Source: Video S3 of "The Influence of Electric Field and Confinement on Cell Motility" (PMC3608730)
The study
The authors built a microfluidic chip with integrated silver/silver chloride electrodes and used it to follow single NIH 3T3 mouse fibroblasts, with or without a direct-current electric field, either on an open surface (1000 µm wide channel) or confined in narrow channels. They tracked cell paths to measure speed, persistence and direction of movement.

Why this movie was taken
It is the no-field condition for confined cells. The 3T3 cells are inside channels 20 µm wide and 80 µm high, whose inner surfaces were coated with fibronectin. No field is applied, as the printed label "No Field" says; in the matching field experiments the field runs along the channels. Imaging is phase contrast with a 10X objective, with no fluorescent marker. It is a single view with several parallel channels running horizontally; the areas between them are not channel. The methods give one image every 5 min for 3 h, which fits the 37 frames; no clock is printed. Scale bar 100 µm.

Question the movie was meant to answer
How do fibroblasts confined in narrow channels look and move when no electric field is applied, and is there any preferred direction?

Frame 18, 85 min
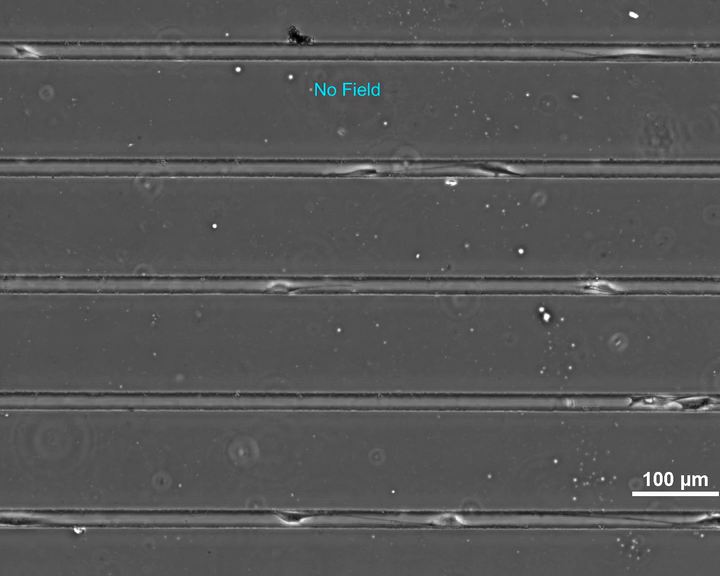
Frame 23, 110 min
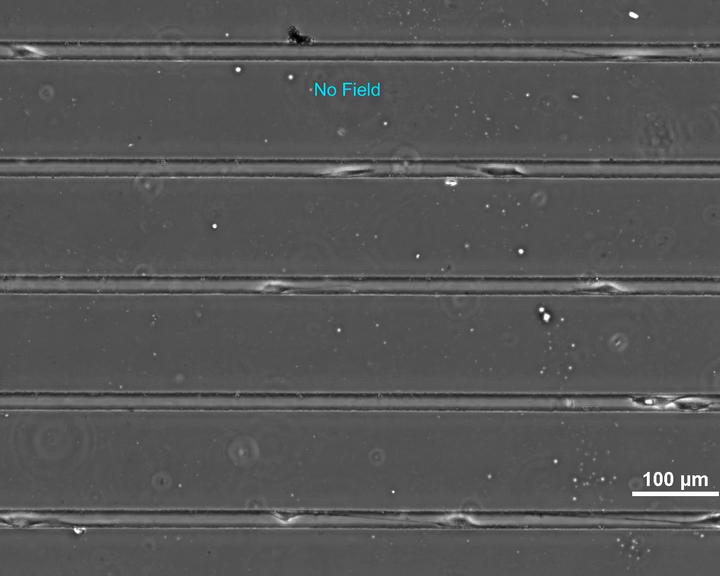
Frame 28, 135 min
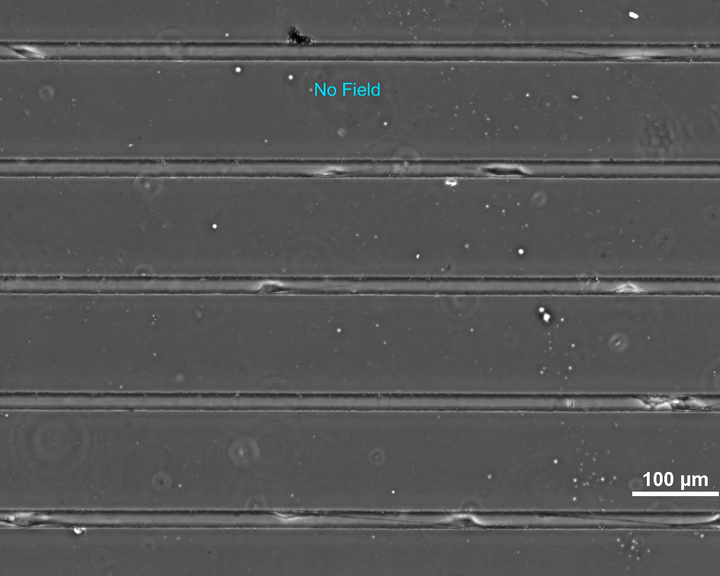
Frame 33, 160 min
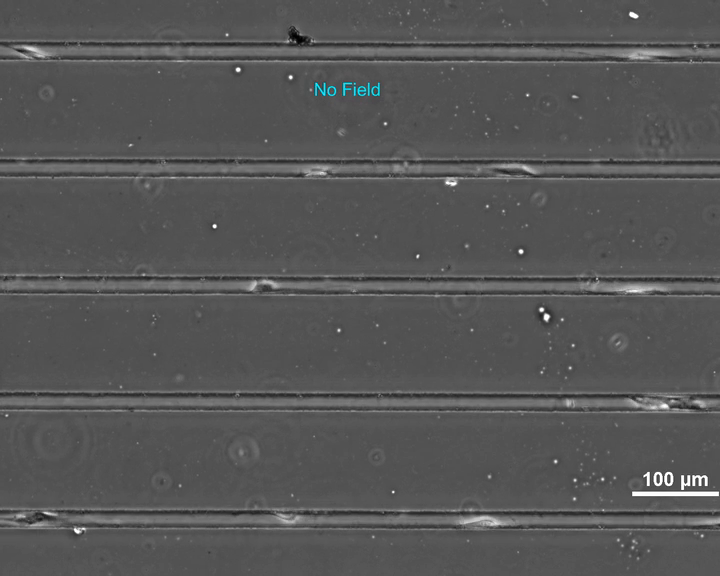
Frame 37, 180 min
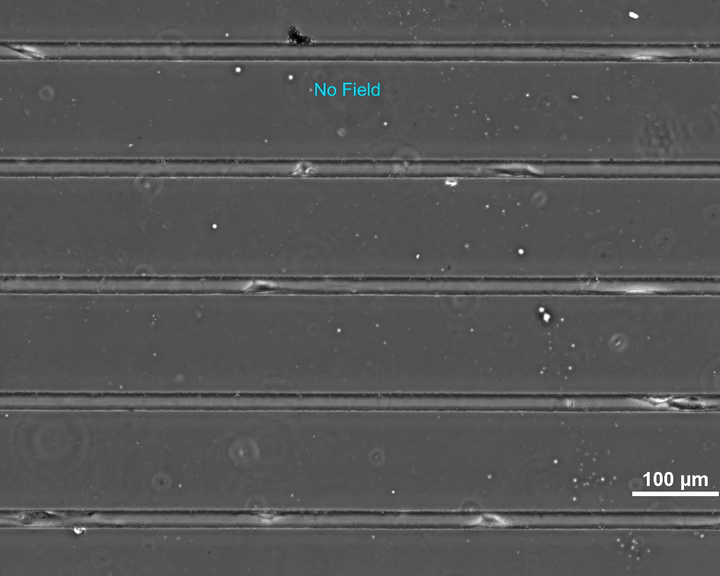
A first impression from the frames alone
Two cells lie diagonally between opposite side walls, then the body drops onto the wall the front was holding when the rear lets go. Seen: in the third channel, from about 85 to 120 min, the cell body lies toward the upper wall and its front slopes down to the lower wall. By 125 min it is a compact bright lens on the lower wall, about 15 µm further on, and from 155 min it spreads along that wall. In the lowest channel the neighbour has a similar diagonal form until 140 min. After the thread behind it is lost, it is a dome on the lower wall at 145-165 min, then reaches up to the opposite wall by 170 min. Established: fibroblasts grip fibronectin at the front and pull the rear free by contraction. Inference: in a channel with two adhesive side walls, front and rear can hold different walls, so release produces a sideways transfer as well as a forward step. This would be a zigzag gait made possible by confinement. The notes treat these as contract-and-spread steps and do not mention the change of wall. The main limits are two cells and a projection through an 80 µm deep channel.

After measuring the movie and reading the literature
Confined fibroblasts dome and shorten; no zigzag shown
Two fibroblasts in narrow channels change shape abruptly, one as its rear advances and one as its thread is lost, but one of the two never visibly touched the opposite wall and the other lost a second contact, so a zigzag from wall to wall is not shown.

A fibroblast in a 20 µm channel coated with fibronectin could hold one side wall with its rear and the other with its front. The first reader proposed that two cells do so, and that letting go of the rear drops the body onto the front's wall: a zigzag gait. Adhesion and height, which would decide it, cannot be tested in this movie.

The abrupt events are there in 2 of 2 cells. In the third channel the right-hand cell turns from an arched form into a bright lens on the lower wall within 5 min, f25-26, with a 9.1 µm axial step and a 3.7 µm shift of its bright centroid. In the lowest channel the right-hand cell loses its thread at f28-29 and is a lower dome at f30.

A clean change of wall is seen in 0 of 2. In the third-channel cell, the 'diagonal body' is a bright arc over dark material on the lower wall, with the tail low in the channel. The upper wall's image never passes threshold, though it comes close at f16-19, while the lower wall's is disturbed throughout. The same test does register upper contact in other cells. The cell domes up again on the same wall. I infer a wall-seated cell whose height and halo change.

The lowest-channel cell is equivocal. At f19-24 its visible rear third touches the upper wall strongly and the lower weakly, as the first reader suggested. By f26-29, before release, it also occupies the lower wall, and upper contact returns at f35. It appears to lose a second contact rather than change walls.

One cell not named, the right cell of channel 2, fits better: its upper contact is gone by f19-21 and its body ends low. Most of that crossing was gradual.

As a general gait the evidence is mixed and weak. Across six cells, 21 rear advances had a median transverse step of 0.49 µm against 0.37 µm elsewhere (p=0.32). A shift test on the mean gave p=0.049, and steps of 2 µm or more accompanied 3 of 21 advances against 7 of 195 other intervals. The detector missed two events of interest. No cell was seen to alternate walls. One S4 cell changed wall slowly.

The paper already reports contact with channel bottom and walls and plots transverse excursions of about ±5 µm. Abrupt fibroblast tail retraction is known. What remains is an occasional, untested loss of opposite-wall contact.

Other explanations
1. Wall-to-wall transfer on rear release. 3R: about 0.07. 5R: about 0.3; timing and the f19-24 contacts fit, but the lower wall was occupied by f26-29 before release, and upper contact returns at f35. Outside the named cells, 1 candidate: the right cell of channel 2 (2R), rear on the upper and front on the lower wall, upper contact gone by f19-21, largest transverse steps at f19-20 (2.0 and 1.3 µm). Its dark body crossed gradually from f1 to f18, before the release.

2. A general zigzag gait: about 0.05. No cell of the six tracked was seen to alternate walls repeatedly. Test of rear advance against transverse step, pooled over six cells (216 intervals): 21 advances of 6 µm or more, median step 0.49 µm against 0.37 µm elsewhere (Mann-Whitney p=0.32; rho -0.02, p=0.78). Circular-shift test: median difference p=0.31, fraction of large standardised steps p=0.37, but mean difference p=0.049. Steps of 2 µm or more: 3 of 21 advances against 7 of 195 other intervals (by subtraction), so a link in a minority of events is possible. The test is weak: the rear detector did not flag 5R f30 or 2R f19, the very events of interest, and results vary with threshold.

3. Height or focus change alone: about 0.15; not excludable in projection.

4. Drift or compression: under 0.02.

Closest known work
Nearest opened: PMC3608730 (source): cells touch channel bottom and walls, trailing edge contracts in the field, small transverse excursions plotted. PMC10881163 (opened in part): fibroblasts retract a narrow trailing edge abruptly, often passively on release of adhesions; same rear step, no channel.
Left as new after these: only a possible occasional loss of the opposite-wall contact at rear release, untested.
PMC2806915 (opened in part): Panc-1 cells follow walls; wall contact area affects migration mode; no wall switch in the passages read.
PMC11806051 (opened in part): field plus confinement, 'push-and-pull' versus 'sliding'; narrower channels, no wall switch in the passages read.
PMC2843632 (opened in part): fibroblasts in fibronectin-coated microwells with adhesive walls; not migrating.
PMC6414652 (abstract opening only): adhesion failure and matrix recoil drive rapid migration on fibres.

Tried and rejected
Drift checked and corrected. Early and late references both used for 3R, in case debris near x about 590 hid contact. Thresholds of 6, 9 and 15 grey levels tried on selected frames: 3R at most 9 columns above 6, none above 9; 5R maxima 24-32 in contact frames, 10-11 at f30 and f33. Rear-advance thresholds of 4, 8 and 10 µm: medians unchanged (0.37-0.38 against 0.38-0.39 µm); steps of 2 µm or more in 3 of 50, 3 of 15 and 1 of 10 advances. Large steps in 2L (f32, f34) and 5L (f34) may be tracking changes in faint or crowded cells. For 5L the late reference contains the cell, so its band values were not used; by eye it begins diagonal and later sits on the upper wall. Repeated S4 frames were dropped. Nine literature searches gave no paper on wall switching; not proof of absence. An earlier draft gave the 0.49/0.37 medians in px; they are µm.

